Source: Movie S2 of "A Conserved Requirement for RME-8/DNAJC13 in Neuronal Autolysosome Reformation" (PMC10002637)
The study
The authors examine what RME-8/DNAJC13, an Hsc70 co-chaperone known from endosomes and linked to neurological disease, does in neurons. They image touch neurons in living C. elegans and cultured mouse cortical neurons, comparing normal and RME-8-deficient cells.

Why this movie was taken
It is the control, rme-8(+), for a matching movie of the temperature-sensitive mutant rme-8(b1023ts). It shows the soma of an ALM touch neuron in a live worm immobilised with levamisole. Green is LMP-1::mNeonGreen, a transmembrane lysosome marker, expressed from the touch-neuron promoter mec-7. Single panel, spinning-disk confocal, 100x objective. No clock or scale bar is visible. The caption says 1 s increments for 90 s, but the file has 46 frames, so the true frame interval is unsure. That count would also fit the mutant movie (1 s steps for 45 s), so the genotype, taken from the caption, is not fully certain.

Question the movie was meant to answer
How do LMP-1-labelled lysosomes in the soma look and behave over time when rme-8 is normal?

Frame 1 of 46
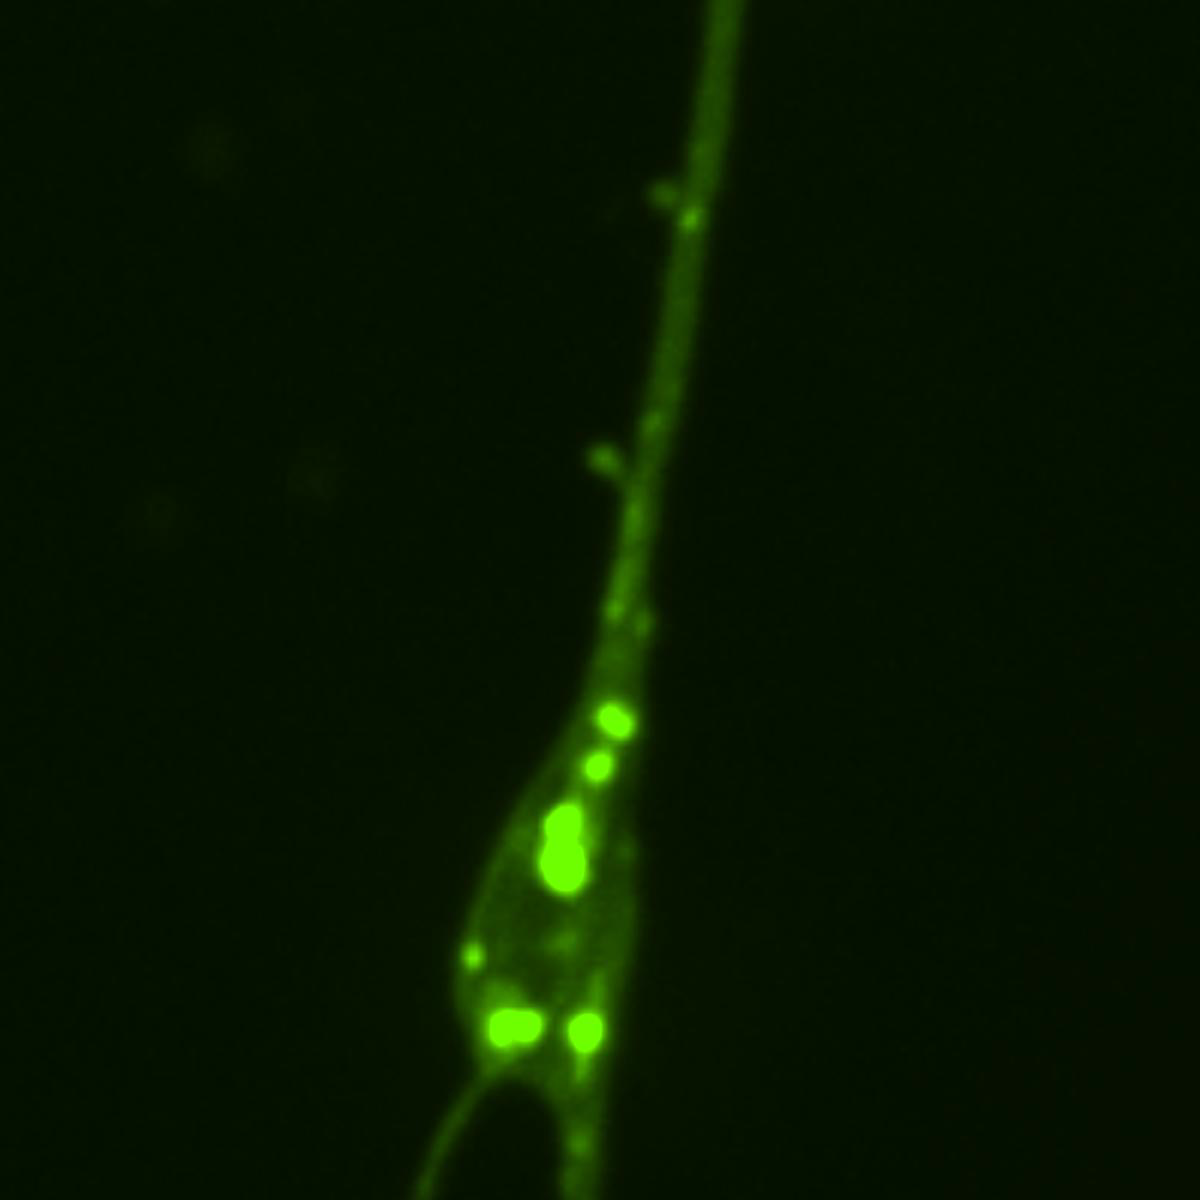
An ALM touch neuron stores and renews its degradative machinery in a small cell body that serves a long sensory process. Its lysosomes receive cargo from endosomes and autophagosomes; in other cells they also fuse, split and extend membrane tubules that recycle lysosomal proteins and rebuild new lysosomes. RME-8 recruits Hsc70, an ATP-driven chaperone that takes protein assemblies apart, and on endosomes it helps to limit clathrin coats and keep recycling and degradative domains separate. The experiment asks whether neuronal lysosomes also depend on it, and this cell, by the caption, supplies the normal reference.

LMP-1, the worm LAMP-like protein, is concentrated here in a few compact lysosomes: two round ones where the soma tapers into the thick neurite, a large two-lobed body just below, a small one at the cell edge, and a bright pair and a single body at the opposite end. They surround a dimmer central region, probably the nucleus. The two-lobed bodies could be touching, fusing or dividing lysosomes, and saturation hides any membrane between them. Faint extensions run from the single body, possibly tubules. Weaker LMP-1 outlines the soma and fills the neurites, suggesting some marker at the plasma membrane or in small carriers.

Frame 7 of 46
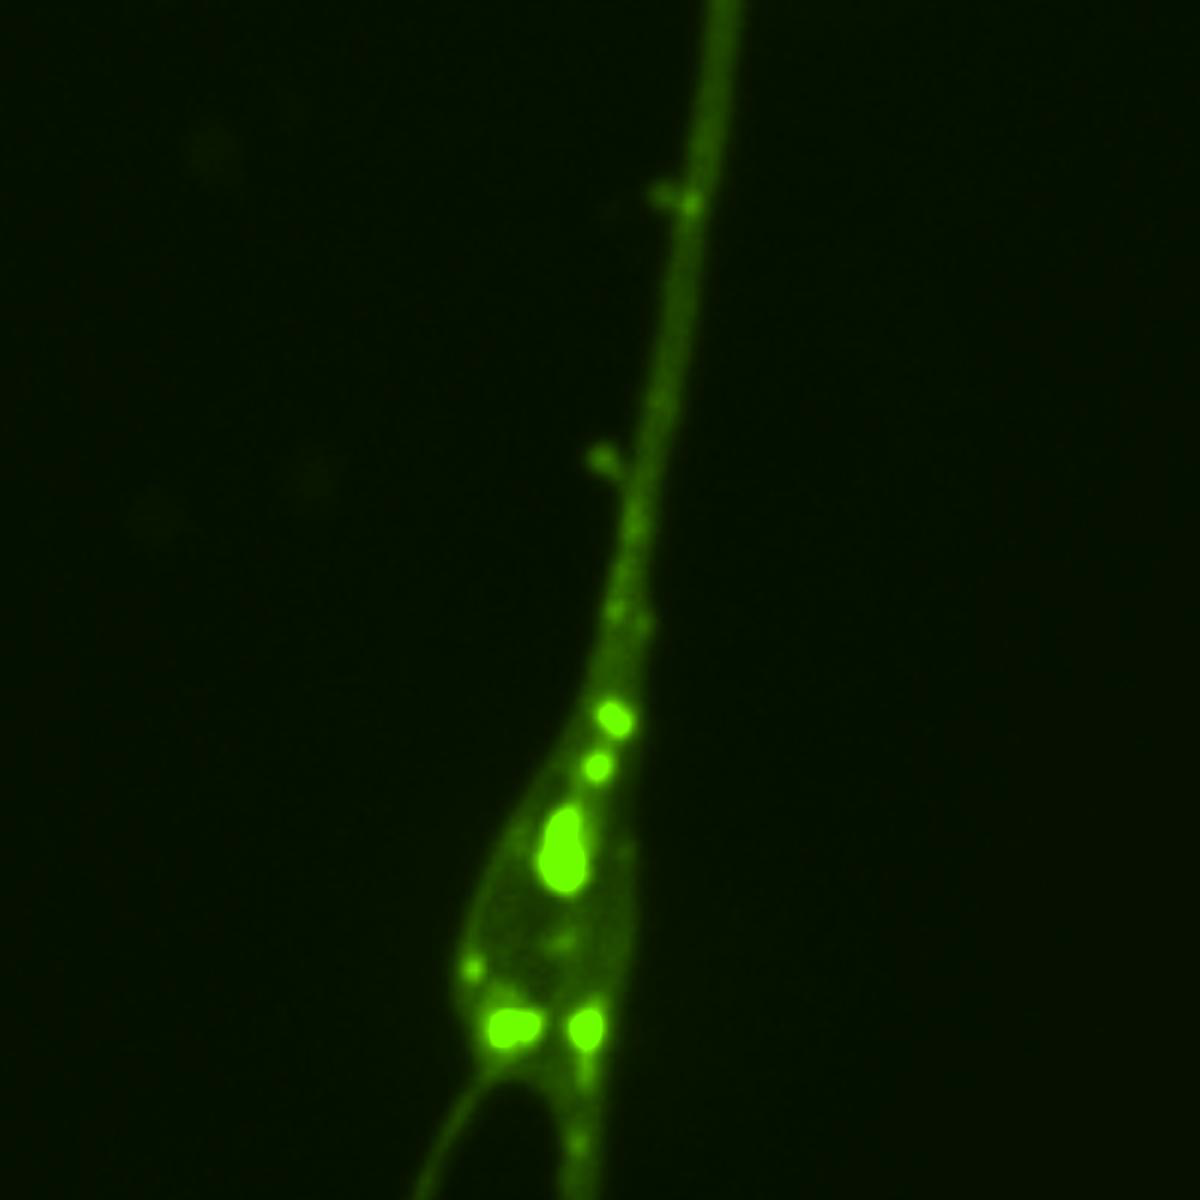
The large lysosomes stay anchored while reshaping their membranes, and smaller carriers move between them. The two round lysosomes at the base of the thick neurite hardly shift, so the soma is holding still and the changes are local. The waist of the large two-lobed body fills in over the first few frames, leaving one tapered outline. Two touching lysosomes may be merging, but one rolling over the other would look the same, and saturation hides any dividing membrane.

The single lysosome at the opposite end loses its faint extension toward the nucleus, while its tail toward the neurite becomes more distinct. This strengthens the idea that it extends a tubule, though no piece has detached. The small body at the cell edge creeps toward the neighbouring pair, with its clearest step at the end, and dims slightly, perhaps by leaving focus. Such slow, short movement suggests tethering or confinement rather than a sustained motor-driven run.

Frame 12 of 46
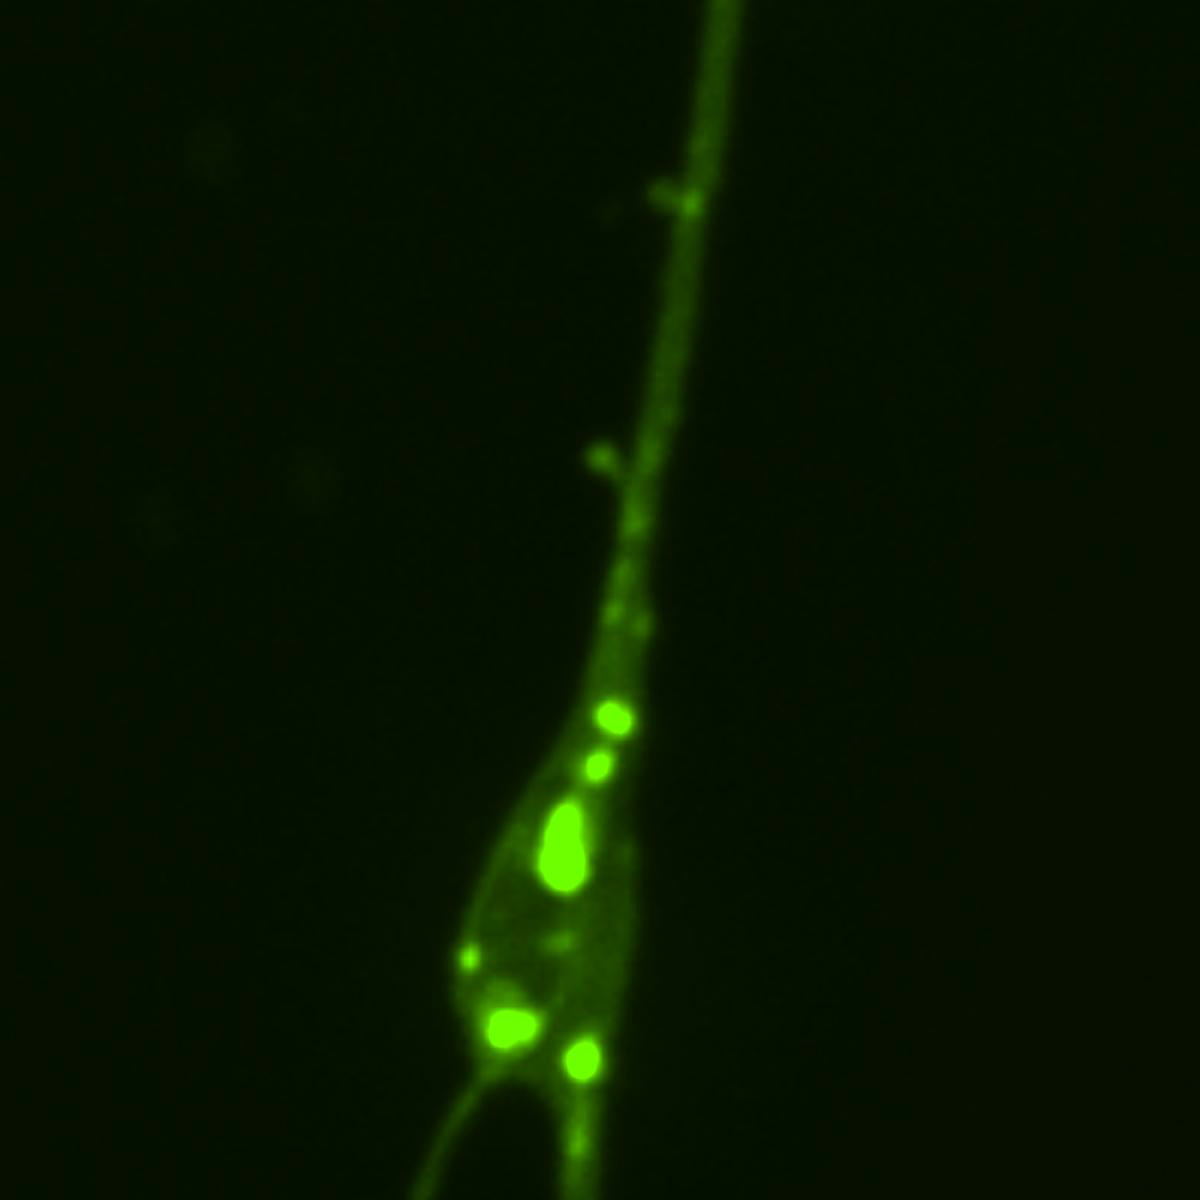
The single lysosome at the far end of the soma breaks from its anchored state and moves into the mouth of the neurite beside it. It holds still at first, then slides nearly one body length along the line of its tail, fastest midway and slowing at the end. The tail lengthens just as the slide begins and then runs ahead of the body as a thin strand, reaching a small punctum that has sat in this neurite since the first frame. The punctum stays in place and roughly doubles its LMP-1 signal. Probably a microtubule motor pulled a membrane tubule out first and the bulk followed, with the tubule tip now overlapping or touching the older punctum; a carrier running ahead of the lysosome is also possible. No new separate fragment appears. The start-and-stop motion fits a brief motor pull against tethers.

The small body at the cell edge reverses, mostly in the last frame, stepping away from the pair and sharpening, so its earlier approach was not a committed journey toward fusion. The pair looks more compact, perhaps through merging or rotation, beside a dim rounded compartment carrying less LMP-1. The lysosomes at the thick neurite's base stay put, ruling out whole-cell drift.

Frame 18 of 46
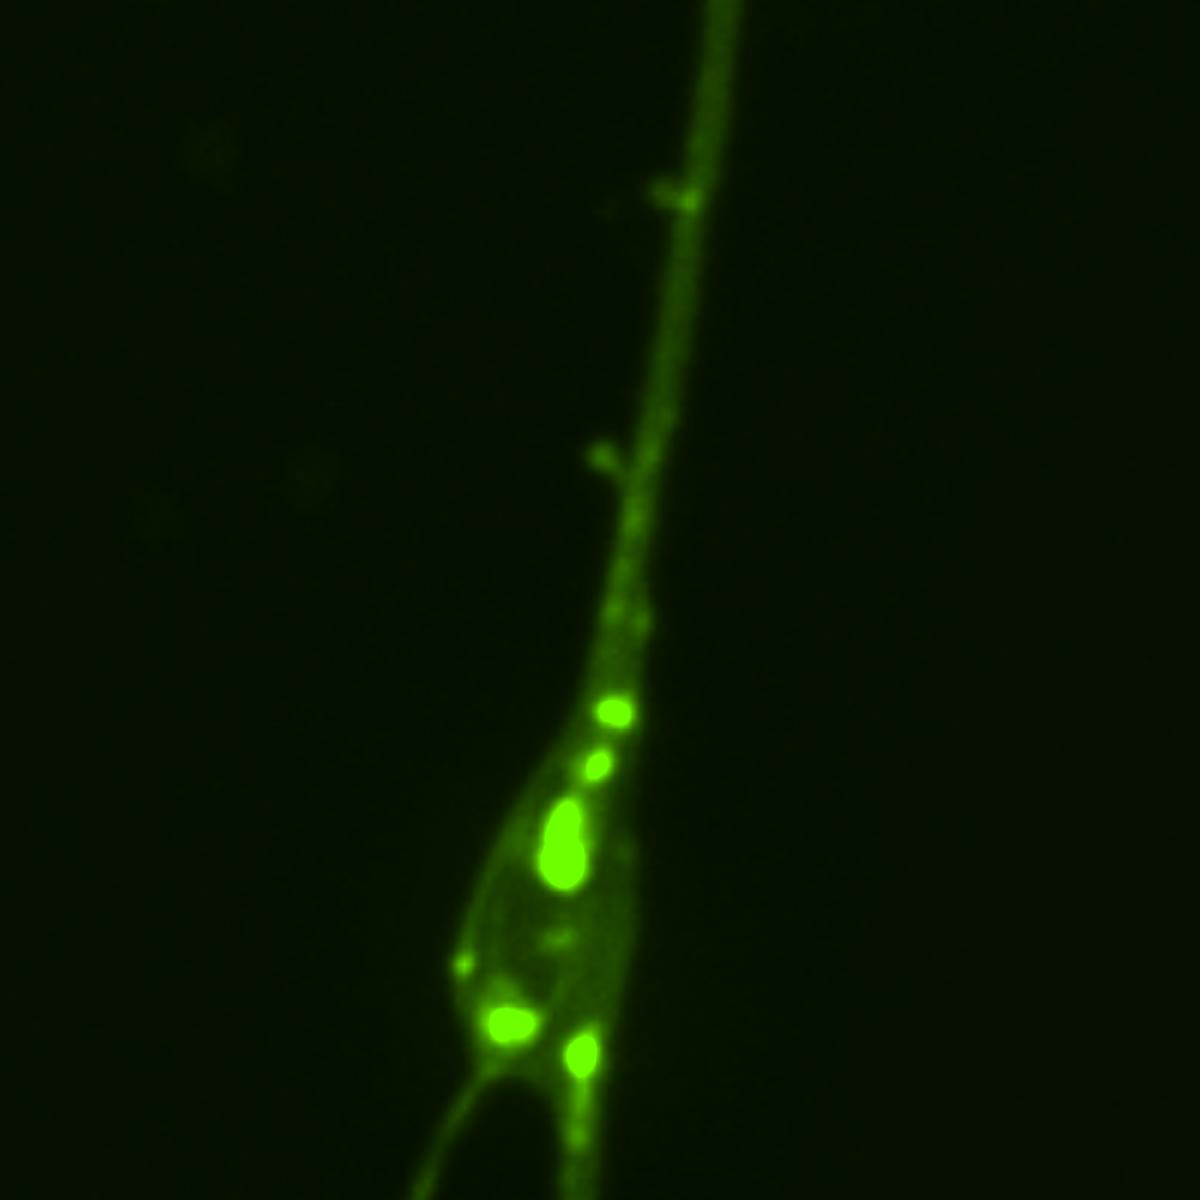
The lysosomes settle back into a confined state, changing shape more than place. The single lysosome stays near the mouth of its neurite but backs toward the soma by about a third of its length, then advances again in the last frame and stretches along the neurite axis. The thin strand to the stationary punctum ahead persists throughout and is clearest at the end, while the punctum keeps its extra LMP-1 for most of the interval. This probably reflects opposing pulls from motors and tethers on a lysosome with a tubule extended; nothing is seen to detach.

The small body at the cell edge turns back toward the compact pair in short steps and ends dimmer, so it shuttles locally without a sustained run. The outermost lysosome at the thick neurite's base turns or flattens across the neurite while its neighbour holds position. The large two-lobed body keeps a tapered outline with no clear waist, so merged or closely pressed lysosomes both remain possible. A small shared shift of the soma and focus could account for some of these outline changes.

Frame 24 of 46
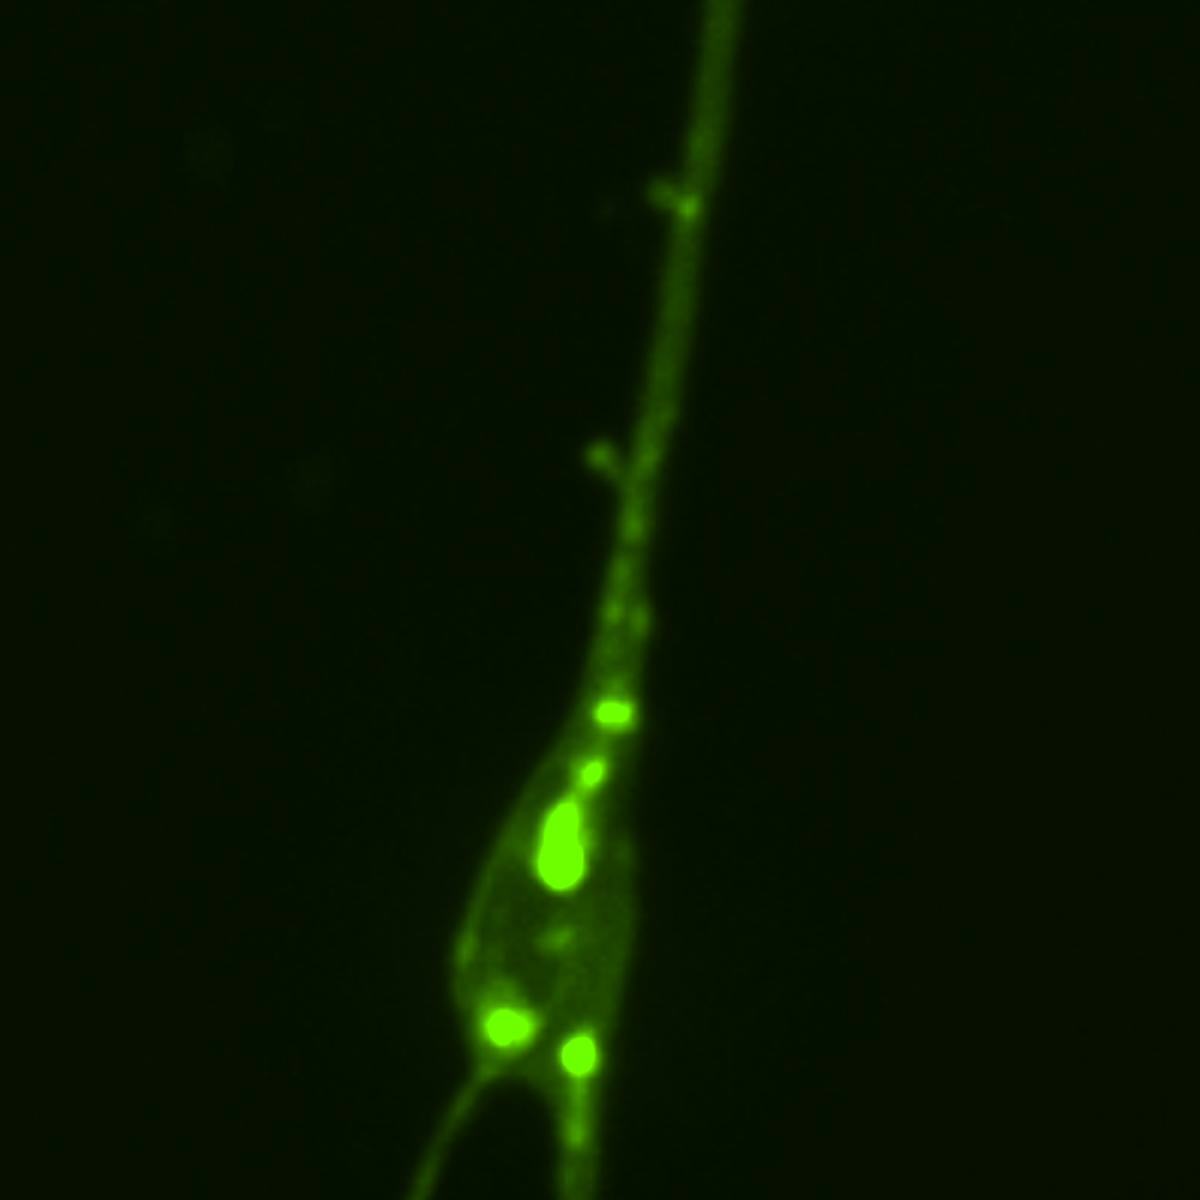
The small carrier at the cell edge leaves its post quickly, while the large lysosomes make only short moves. It stays bright beside the compact pair, dims, then is gone from that spot within one frame. A faint, elongated streak remains slightly farther along the edge, toward the thick neurite. The carrier probably moved that way while leaving focus, or was stretched, as a motor pull would do. Fusion with the pair is unlikely, since the pair neither gains an added lobe nor shifts to meet it.

At the thick neurite's base, the inner lysosome creeps toward the large two-lobed body until a thin LMP-1 bridge seems to span the gap. This could be a tubule or contact before fusion, but blur between two bright bodies would look similar. Its outer neighbour flattens further without following, so this is not whole-cell drift, and a faint nub grows on its outward side.

The single lysosome stretches abruptly into its neurite just as the strand ahead of it breaks, and the punctum falls back to its original brightness. The tubule was probably drawn back into the body, leaving no extra membrane behind. The body then rounds up and a strand reaches the punctum again by the end, so the extension is repeatable.

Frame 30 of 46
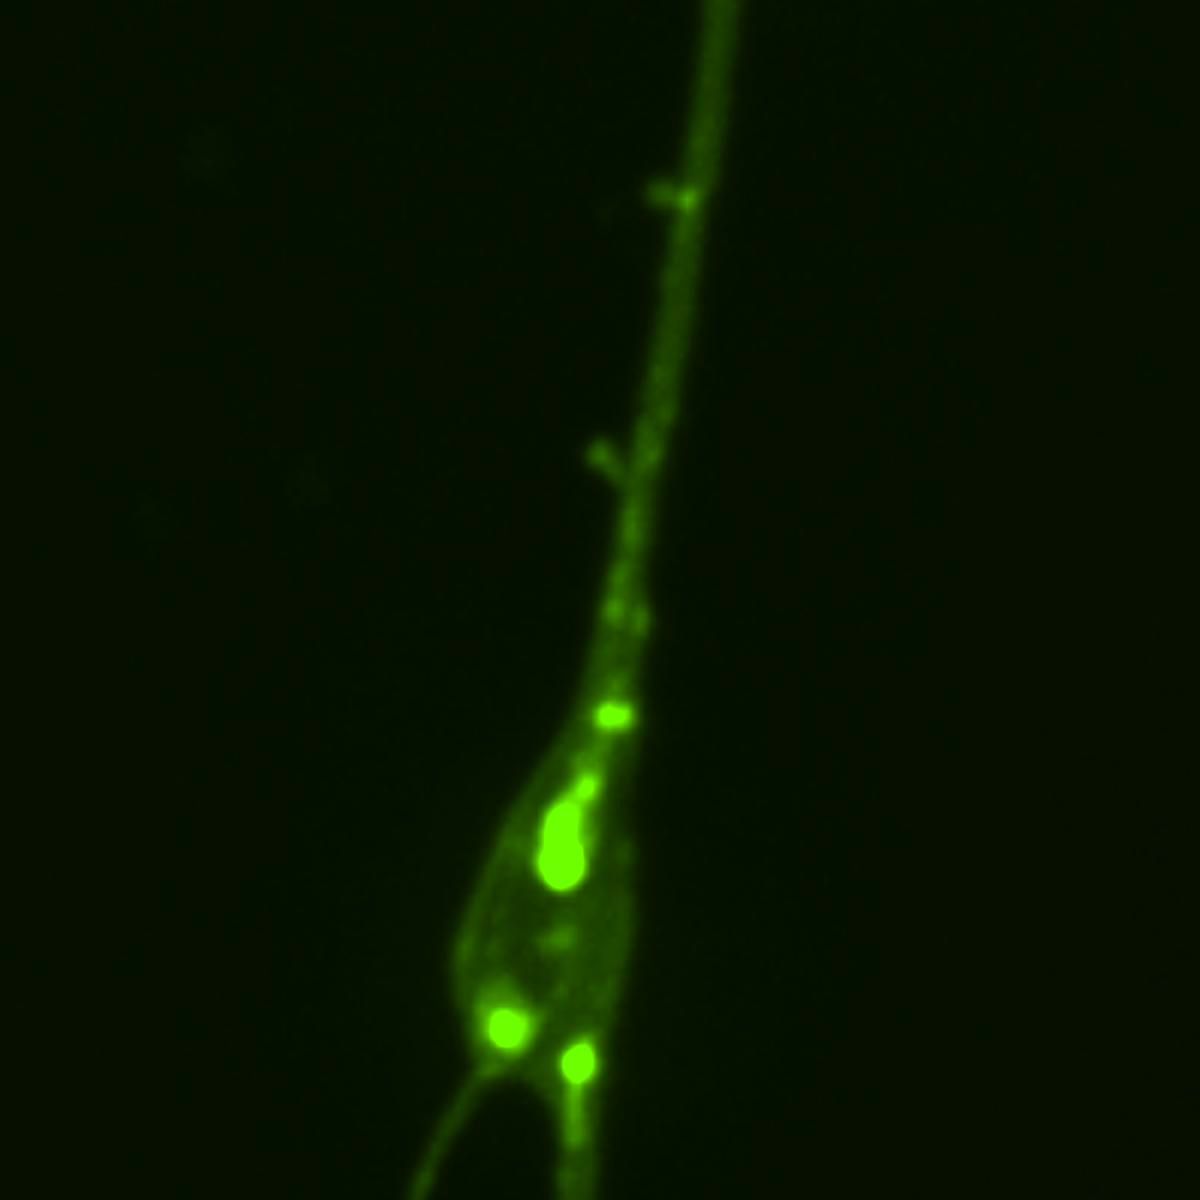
The inner lysosome at the thick neurite's base closes on the large two-lobed body, creeping at first and moving most in the last two frames, until the two touch through a short LMP-1-rich neck. Its outer neighbour holds position, so this is real convergence. The inner body also looks smaller and drawn out, with a faint strand trailing toward that neighbour. It is probably being docked, or pulled in along a tubule, as a prelude to fusion or membrane exchange. Its outline stays separate, so fusion is not shown, and some of its dimming could be loss of focus. The outer neighbour keeps a faint nub on its outward side, which begins to draw away from the body at the end, perhaps a tubule or carrier forming.

The large body shows at most a shallow waist by the end, so pressed lysosomes or an incomplete merger remain possible. The compact pair rounds into one sphere beside its dim compartment. Its bright area is now almost a third smaller than in the first frame, far more than its neighbours lose, which favours one lysosome turning behind the other or leaving focus, though merging is not excluded.

The single lysosome makes a small early step into its neurite, then stalls, with a continuous strand linking it to the stationary punctum ahead. The edge streak brightens once and fades without a visible destination, as if crossing the focal plane.

